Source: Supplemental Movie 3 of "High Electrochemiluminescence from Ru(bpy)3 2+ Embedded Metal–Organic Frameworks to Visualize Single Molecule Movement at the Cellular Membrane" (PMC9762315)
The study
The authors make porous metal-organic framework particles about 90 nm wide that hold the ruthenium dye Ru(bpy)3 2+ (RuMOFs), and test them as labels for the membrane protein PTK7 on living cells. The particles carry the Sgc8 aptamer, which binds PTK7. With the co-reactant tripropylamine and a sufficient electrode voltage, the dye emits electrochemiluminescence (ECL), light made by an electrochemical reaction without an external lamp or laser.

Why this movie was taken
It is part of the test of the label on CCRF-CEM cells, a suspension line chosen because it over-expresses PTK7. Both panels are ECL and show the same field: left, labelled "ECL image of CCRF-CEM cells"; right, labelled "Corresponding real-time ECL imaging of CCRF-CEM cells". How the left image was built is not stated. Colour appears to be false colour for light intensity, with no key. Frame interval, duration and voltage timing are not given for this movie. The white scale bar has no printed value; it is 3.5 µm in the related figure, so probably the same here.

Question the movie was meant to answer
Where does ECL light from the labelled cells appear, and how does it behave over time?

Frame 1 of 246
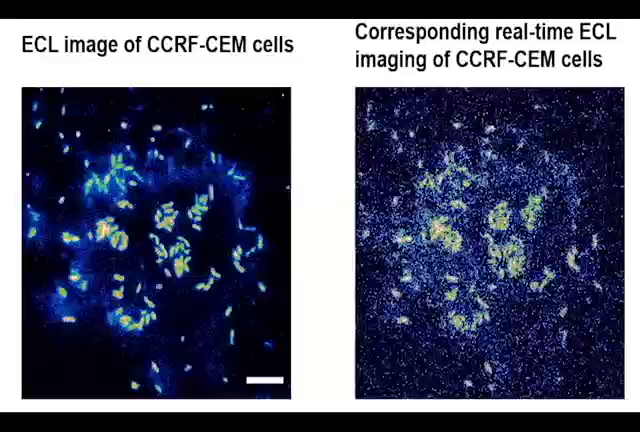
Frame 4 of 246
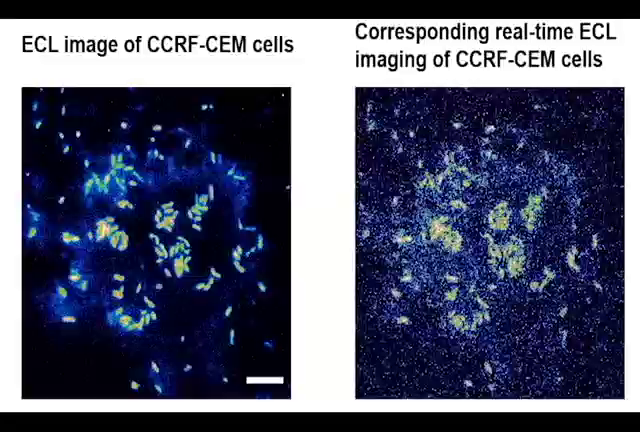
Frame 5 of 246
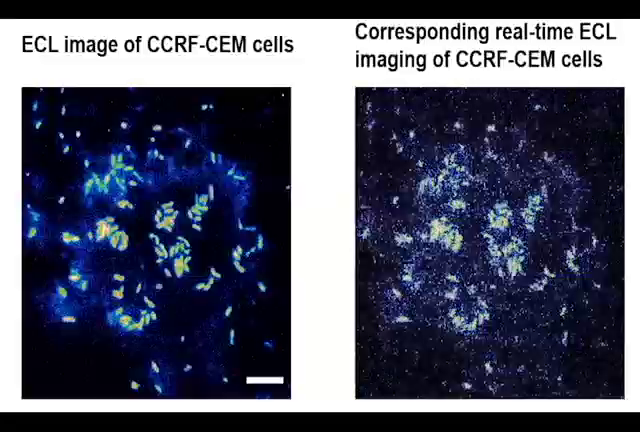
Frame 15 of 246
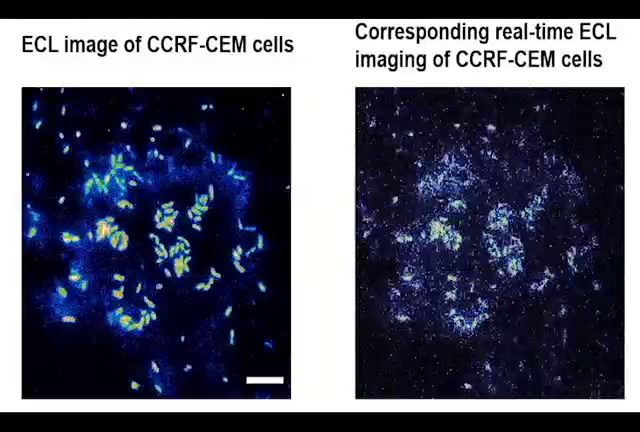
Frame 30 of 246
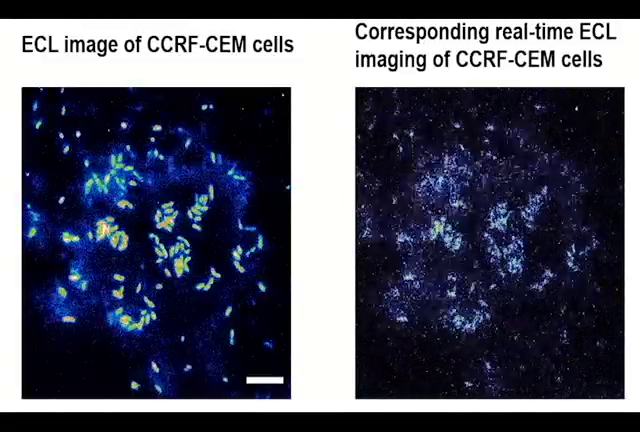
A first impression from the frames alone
Emitters are uniform rods, about 1 by 0.4 µm, packed side by side and end to end like bacteria or microcrystals. Seen: the emitters share one short-rod shape and similar size whether bright or dim, clustered or isolated. They form rosettes, side-by-side packs and curved end-to-end chains. If the bar is 3.5 µm, each is about 1 µm long. Established: a 90 nm particle imaged optically should be a round, diffraction-limited spot, and receptors on a membrane have no reason to give rods of one length. Inference: the light may come from rod-shaped bodies that carry or bind many particles, such as bacteria (cationic dye or particles could stick to a negatively charged envelope), rod-like RuMOF crystals or fixed-length particle chains. If so, much of the signal may not report PTK7. The rods lie in several directions, which argues against simple one-axis blur.

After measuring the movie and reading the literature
Many glowing "single proteins" are rods, perhaps bacteria
On one leukaemia cell, 38 of the 57 light spots that could be measured, spots read in the paper as single protein molecules, are clearly longer than wide although the same label without cells gives round dots; the rods look like small bacteria, but nobody has stained or cultured them to find out.

What these bodies are has not been tested: nothing was stained, cultured or viewed by electron microscopy at these sites. What can be tested here is shape.

The label is a sphere about 90 nm wide and should appear as a round dot. Averaging the real-time panel shows short rods in packs and chains, matching the static panel. Of 112 peaks found without regard to shape, 55 merge with neighbours and cannot be judged. Of 57 that can, 38 are more than 1.5 times longer than wide and 4 are round. A stricter rule gives 19 of 33, and the less crowded subset 28 of 43. Round spots simulated at the same positions give 0 of 112, and the label without cells gives 0 of 28, at about the same spot width. HeLa repeats it more weakly: 28 of 59, with 15 round.

Motion does not explain it: the typical shift is 0.4 px, and length survives in short windows. Only 2 of 57 move by more than 2 px.

Laser-excited images of the same cell, and of two other fields including HeLa, show similar rods by eye. The shape therefore seems to come with the cell preparation, not with the electrode reaction. Cell-free particles are round in ECL and spheroidal by TEM.

Small rod bacteria that hold the label are my best inference, at about 60%. Packing, presence off the cell and in two cell types, and a few pivoting rods (Fig 5B) fit. Several results speak against it. The medium held antibiotics. Bright field shows no clear bacteria. Rod width is no larger than a single particle's spot, about 0.3 µm, which fits a line of particles as well as a thin cell. Length varies by 39%. Elongated spots are more frequent over the cell (21 of 27) than off it (7 of 12). Ramos cells show far fewer spots, as PTK7 labelling predicts. The flat-topped profile I first relied on came from rods chosen by length and does not hold over all 57. Published scale bars disagree by up to 1.7-fold.

The paper plots and outlines the rods but describes single PTK7 proteins, supporting this with 'some' 300 nm spots (Fig S16). Hidden rod bacteria in cell culture are known (PMC7496648); I found no account of them, or of the rod shape, for these images. A DNA stain, unlabelled cells, a scrambled aptamer or plating the stock would decide.

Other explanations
1) Particles lined up as short chains or on narrow cell structures or fragments (about 18%). For: width equals a single particle's spot; rods more frequent over the cell; length varies. Against: rods off the cell too (7 of 12); no dip along the median profile; side-by-side packing (by eye).
2) Rod-like MOF crystals or fixed aggregates (about 12%). For: would glow in both ECL and PL; rod-like MOF crystals are imaged by ECL elsewhere. Against: TEM shows 90 nm spheroids; cell-free label gives 0 of 28 elongated.
3) Motion blur, drift or defocus (about 3%). Against: small shifts, length kept in short windows, many orientations.
4) Merged round spots, compression or display artefact (about 4%). For: 55 of 112 peaks merge and were not measured. Against: 0 of 112 in round spots simulated at the same positions; 28 of 43 in the less crowded subset; PL images.
5) The authors' reading, one particle on one PTK7, for the elongated spots (about 3%). It remains possible for the round minority (4 of 57 here; 15 of 59 in the HeLa real-time panel).

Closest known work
Nearest opened: PMC7496648 (passages): persistent rod-shaped bacterial contamination of human cell cultures, identified by 16S PCR. Same: rod bacteria unnoticed at first in mammalian culture. Differs: no ECL, no mistaken receptor signal. Left as new: the measured evidence that many emitters read as single PTK7 proteins are rods.
PMC9762315 (source, opened): same rods, read as single proteins.
PMC6723614 (passages): Ru(bpy)3 ECL sensing of bacteria; bacteria there are the intended target.
PMC12933479 (passages): rod-like MOF crystals in ECL microscopy, scale bars 100 µm; supports the crystal rival in principle.
PMC7883840 (abstract only): small rod bacterium isolated from neuroblastoma culture.
No paper questioning these images appeared in 7 searches of open titles and abstracts; subscription papers and comment sites were not searchable.

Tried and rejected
Threshold segmentation split packed rods: 63% of 35 above AR 1.5. The capsule fit overstates elongation (16 control emitters gave median 1.96), so its '90% longer than wide' is dropped. The first half-maximum count (8 of 15) was small and fit-selected; replaced by the unselected count. The flat-top profile was circular (chosen by length) and is not confirmed over all 57. 'Uniform length' and 'all emitters' rejected. 'Lengths alike inside and outside' is not used as strong evidence: n=11 and 16, and the elongated fraction is higher over the cell. My region a and b displacements (0.02-0.35 µm) are lower than the 0.3-0.6 µm in S18B for most spots, but measures, rod matching and scale differ, so this is no clean contradiction. PL-ECL match and packing order were judged by eye, not measured.

